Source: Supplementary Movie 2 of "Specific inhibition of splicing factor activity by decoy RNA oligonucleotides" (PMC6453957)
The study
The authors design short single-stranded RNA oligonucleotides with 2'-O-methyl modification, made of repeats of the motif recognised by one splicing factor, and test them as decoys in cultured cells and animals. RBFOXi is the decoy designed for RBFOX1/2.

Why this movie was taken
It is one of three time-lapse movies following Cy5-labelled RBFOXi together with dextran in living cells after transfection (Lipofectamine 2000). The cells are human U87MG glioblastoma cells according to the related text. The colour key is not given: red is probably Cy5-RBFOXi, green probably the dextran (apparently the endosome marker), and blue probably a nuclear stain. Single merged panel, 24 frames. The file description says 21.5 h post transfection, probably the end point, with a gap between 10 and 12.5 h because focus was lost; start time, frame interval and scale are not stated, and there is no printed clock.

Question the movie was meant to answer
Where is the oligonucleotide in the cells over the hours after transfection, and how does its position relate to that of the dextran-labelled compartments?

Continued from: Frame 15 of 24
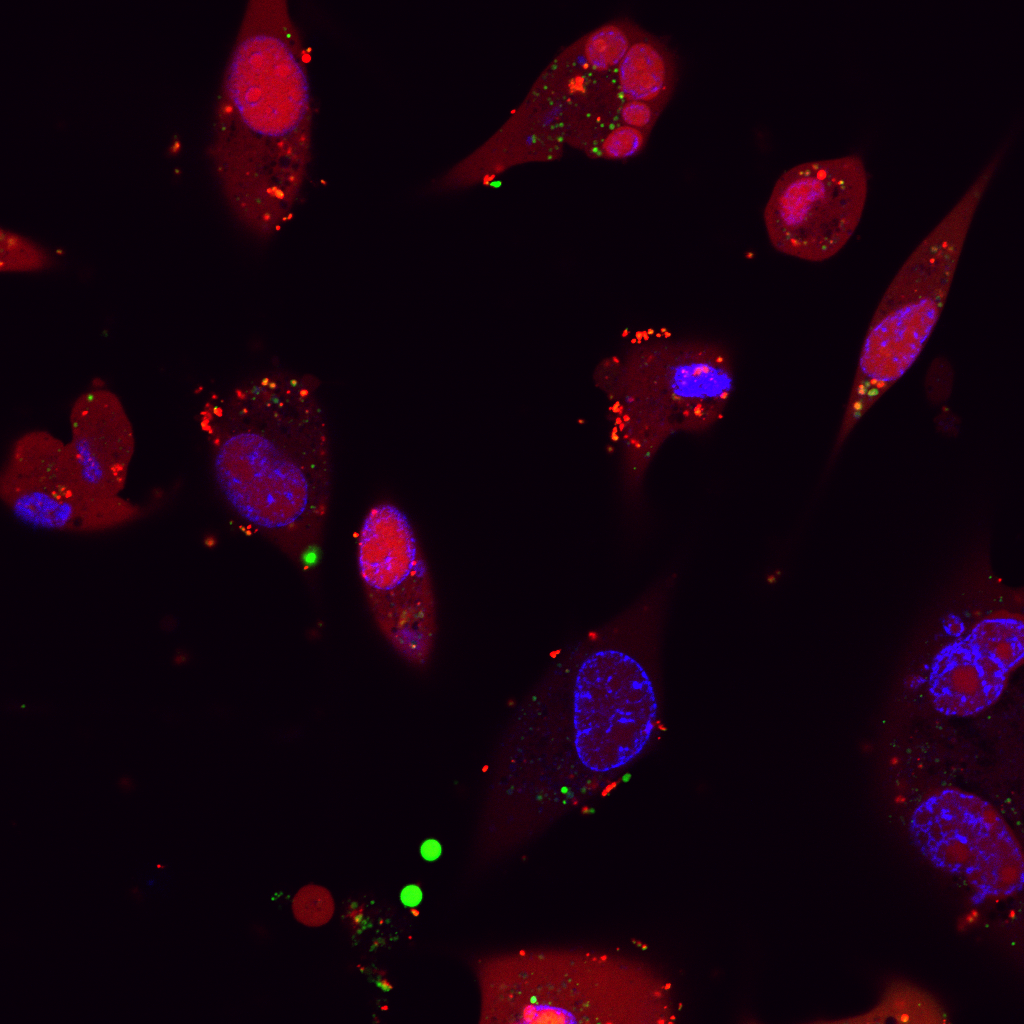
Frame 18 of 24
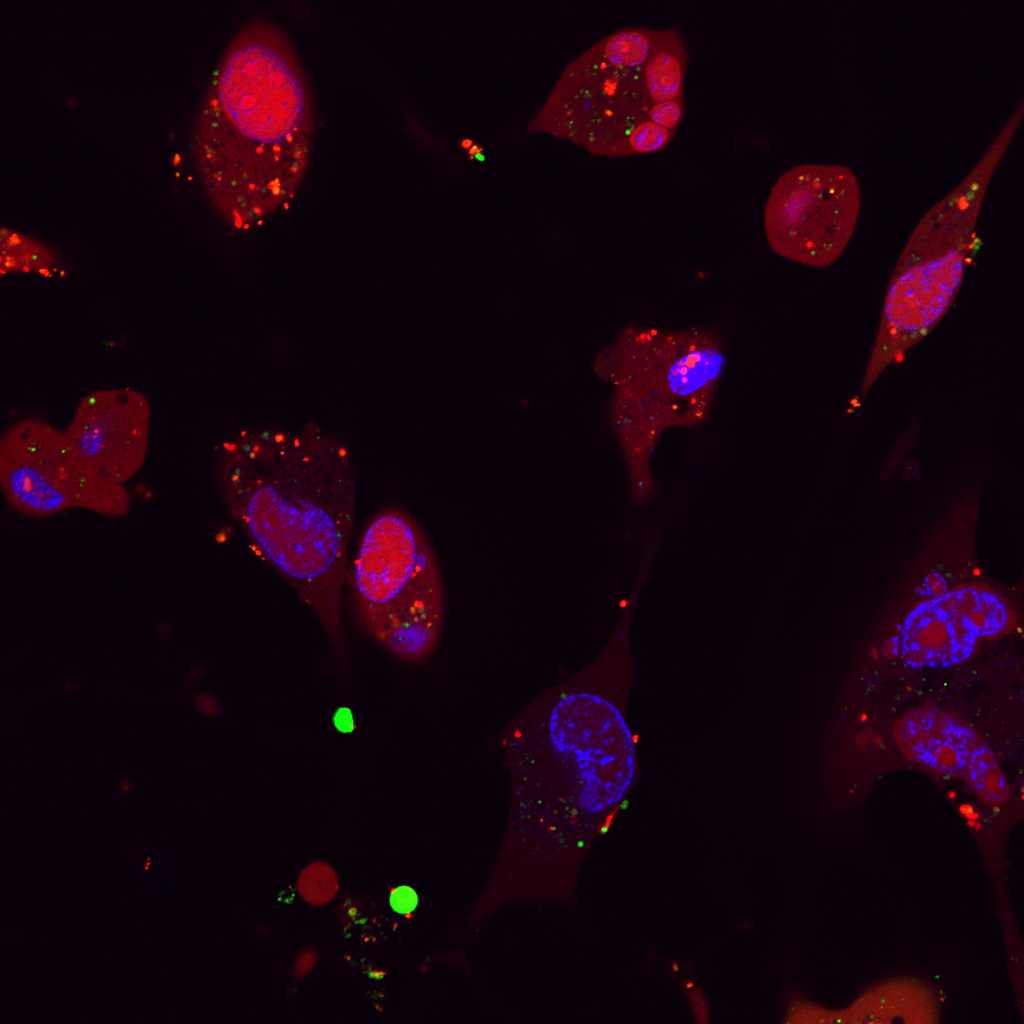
Migration is now reshaping the nuclei while decoy loading stays set cell by cell. The large multinucleate cell pulls further into view and draws out two arms with a concave edge between them. Its lower nucleus narrows alongside that edge, probably squeezed by contractile tension, yet keeps RBFOXi in its probable nucleoli. Its nucleoplasm looks somewhat richer at the end, but compaction or focus could explain that. In the upper-left cell, nuclear RBFOXi rises by about 15% with no change in nuclear area, so compaction is not the reason. The poorly loaded cell's nucleus indents too, mostly in the last step, as the cell extends a long thin process; it remains RBFOXi-poor.

The four-nucleus cell that entered from the top keeps all four nuclei loaded. It retracts its tail, leaving RBFOXi and dextran clumps behind, so some puncta are shed or substrate-bound. RBFOXi foci flicker over the central compact nucleus and finish bright; they carry little dextran, which speaks against dextran-filled vesicles but not against overlying complexes. In the rounded, well-loaded cell, the nuclear stain fades together with nuclear RBFOXi, favouring a focus change over leakage.

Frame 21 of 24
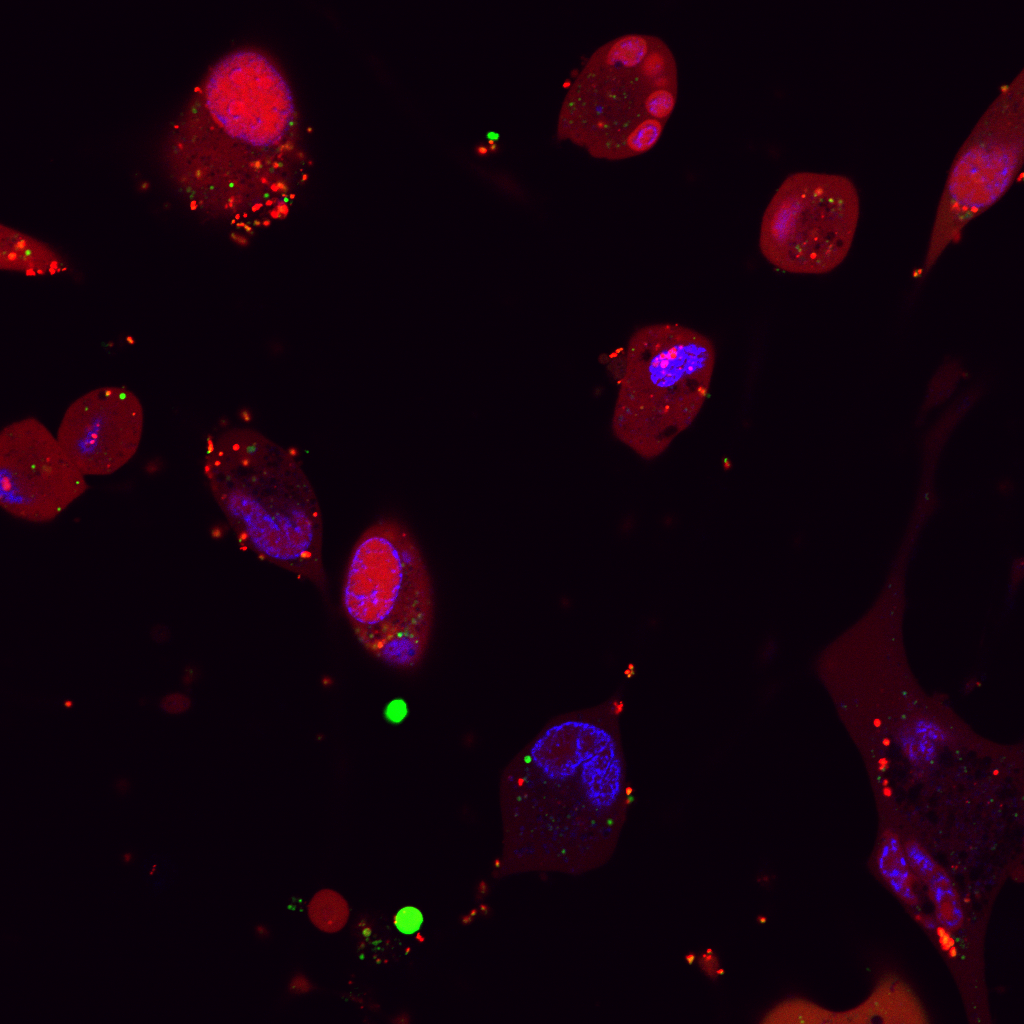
Many cells are now retracting, yet each nucleus largely keeps its RBFOXi loading. The poorly loaded cell pulls in its long processes by the end and compacts, leaving RBFOXi clumps along its former tracks; its nucleus folds further without gaining decoy. The four-nucleus and central compact-nucleus cells also round up, perhaps through weaker adhesion or higher contractility, with toxicity possible.

In the central cell, RBFOXi foci stay with the nucleus as it shifts and widens and still show little dextran, favouring nuclear bodies over the overlying complexes I left open. Cytoplasmic RBFOXi around them brightens, but the diffuse nuclear signal only keeps pace with it.

The large multinucleate cell carries small stained satellites beside its upper nucleus, probably micronuclei or nuclear lobes. Its upper arm thins in the last step, while its lower nucleus resolves into two narrow profiles. Their dimmer nucleolar RBFOXi could reflect a different focal plane.

The left-hand binucleate cell rounds into two one-nucleus lobes that meet at a narrow junction, as two touching cells or a late cytokinesis would.

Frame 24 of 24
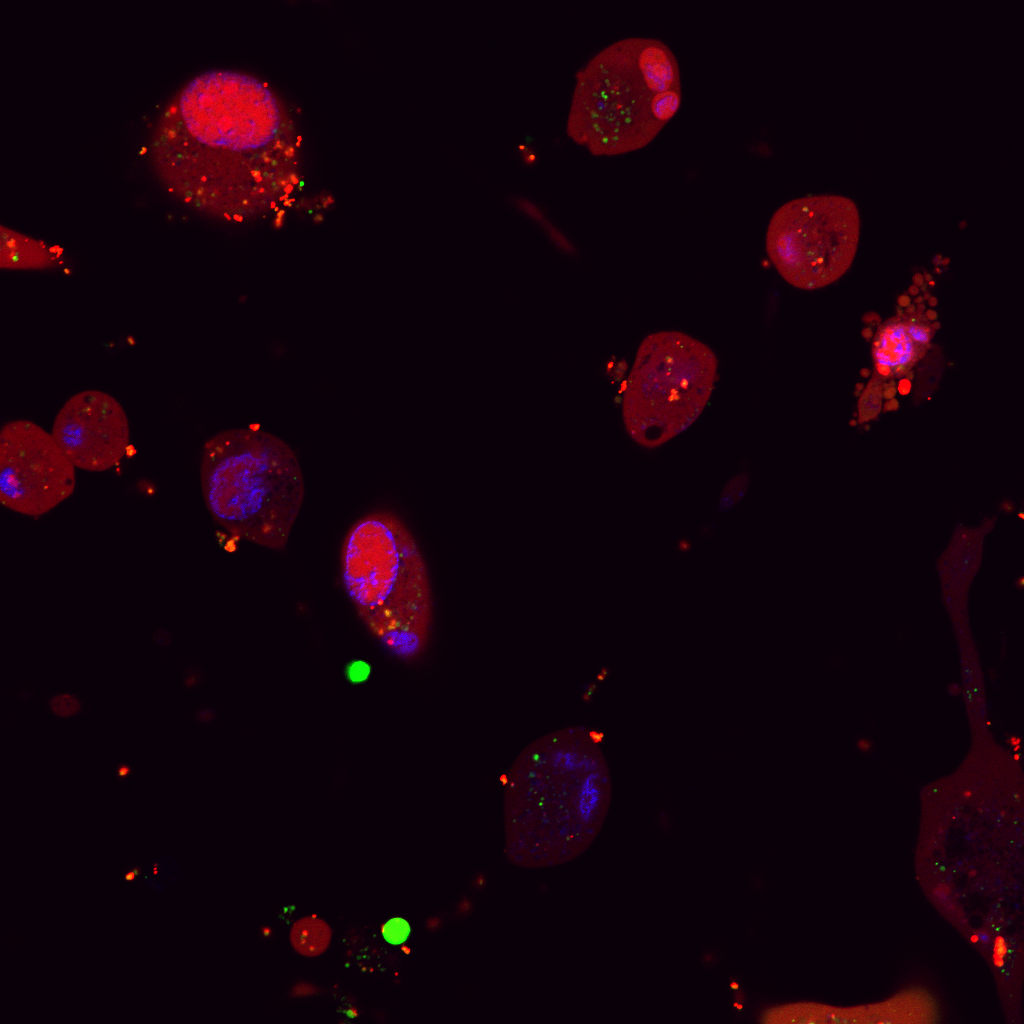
The spindle cell, strongly loaded throughout, dies, probably by apoptosis. Its ends first thin and bead around an intact, RBFOXi-loaded nucleus. In the last step, the cell breaks into many rounded bodies and its nucleus shrinks by more than half and clumps, as caspase-driven contraction and blebbing would produce. Nuclear RBFOXi brightens about 1.5-fold, less than the shrinkage alone could give, so it reflects compaction, not import. No dextran floods it, unlike the earlier lysed cell. Transfection toxicity or light stress could contribute.

Rounding continues elsewhere. In the central cell, the nuclear stain narrows to a bar resembling a metaphase plate, then fades to haze; its chromatin was compact long before and no separating chromosomes are visible, so lost focus in a rounding cell is likelier than mitosis. RBFOXi foci persist without crisp nuclear stain, some with dextran, so I favoured nuclear bodies too strongly.

By the end, the two strongest cells keep loaded nuclei with dextran confined to puncta, while the poorly loaded cell never rises above its faint initial nuclear signal. Decoy can therefore occupy nuclei apart from dextran, but delivery remains uneven, and many RBFOXi puncta stay outside nuclei.

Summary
RBFOXi must leave endocytic vesicles and enter nuclei to meet most RBFOX protein. No clock is shown, so I give frames; the last is probably 21.5 h after transfection. At frame 1, decoy already occupied several nuclei, and dextran filled separate puncta. As blebbing cells spread and migrated (frames 3–18), nuclear loading stayed strongly cell-specific and mostly survived nuclear folding. Compact nuclei were the exception: the central cell lost its nuclear enrichment by frame 3 and a left-hand cell between frames 3 and 4, and neither regained it.

Nuclear RBFOXi rises about 1.8-fold in the upper-left cell (frames 3–24) and about 1.4-fold in the oval cell on the left (frames 6–24), with no growth or shrinkage of the nucleus to explain it. A red-labelled remnant outside cells brightens by about a quarter, so accumulation is convincing in the first cell and modest in the second. Cytoplasmic RBFOXi also brightens in several cells. The spindle cell's nucleus stays level, and the poorly loaded cell never gains nuclear signal.

The trinucleate cell left by the left edge, and a different, four-nucleus cell entered from the top. One dextran-flooded cell disappeared by frame 10. Late on, many cells rounded and the strongly loaded spindle cell fragmented, probably by apoptosis.

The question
The movie answers this partly. RBFOXi occurs in nuclei, diffusely in cytoplasm, and in clumps at cell margins and beside nuclei. Frames 1, 10, 18 and 24 show loaded nuclei in cells whose dextran remains punctate, so some signal has separated from this endocytic cargo. About half of RBFOXi puncta coincide with dextran at first and under a third at the end, always above chance; the rest could be surface complexes or compartments without dextran. Even the poorly loaded cell has about twice as much signal in its nucleus as in its cytoplasm for most of the movie, so its shortage probably lies before nuclear entry; small oligonucleotides can often diffuse into nuclei (PMC11677605).

The escape itself is not seen, and nuclear entry began before frame 1. Single planes, focus changes, the missing 10–12.5 h and assumed channels limit timing and colocalisation. Cy5 signal does not prove intact decoy. Flooded cells, as in frame 6, should be excluded.

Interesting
First, two cells lose nuclear RBFOXi while their chromatin is compact or compacting: the central cell (frames 1–3) and the left-hand cell, or touching pair (frames 3–4). Afterwards their nuclei stay at about the cytoplasmic level even as the cytoplasm brightens. Nuclear envelope rupture or lost nuclear binding could explain this; elsewhere ruptures mix nuclear and cytoplasmic contents (PMC7529418). I am confident of the loss, not the cause. An NLS reporter, lamin staining and z-stacks would test it.

Second, the oval cell's small stained body carries RBFOXi with a bright internal body at frame 1, dims by frame 3 and is near cytoplasmic level from frame 4, while the main nucleus stays loaded. A micronucleus or small second nucleus that lost its barrier is plausible, but focus contributes. Confidence is moderate; lamin and nuclear-pore staining would discriminate.

Third, nuclear brightening is cell-specific. Uptake, escape or nuclear binding, including to RBFOX, could set it. Volumetric tracking with a galectin reporter for endosomal damage, a scrambled Cy5 oligonucleotide, free Cy5 and RBFOX knockdown would separate these possibilities.

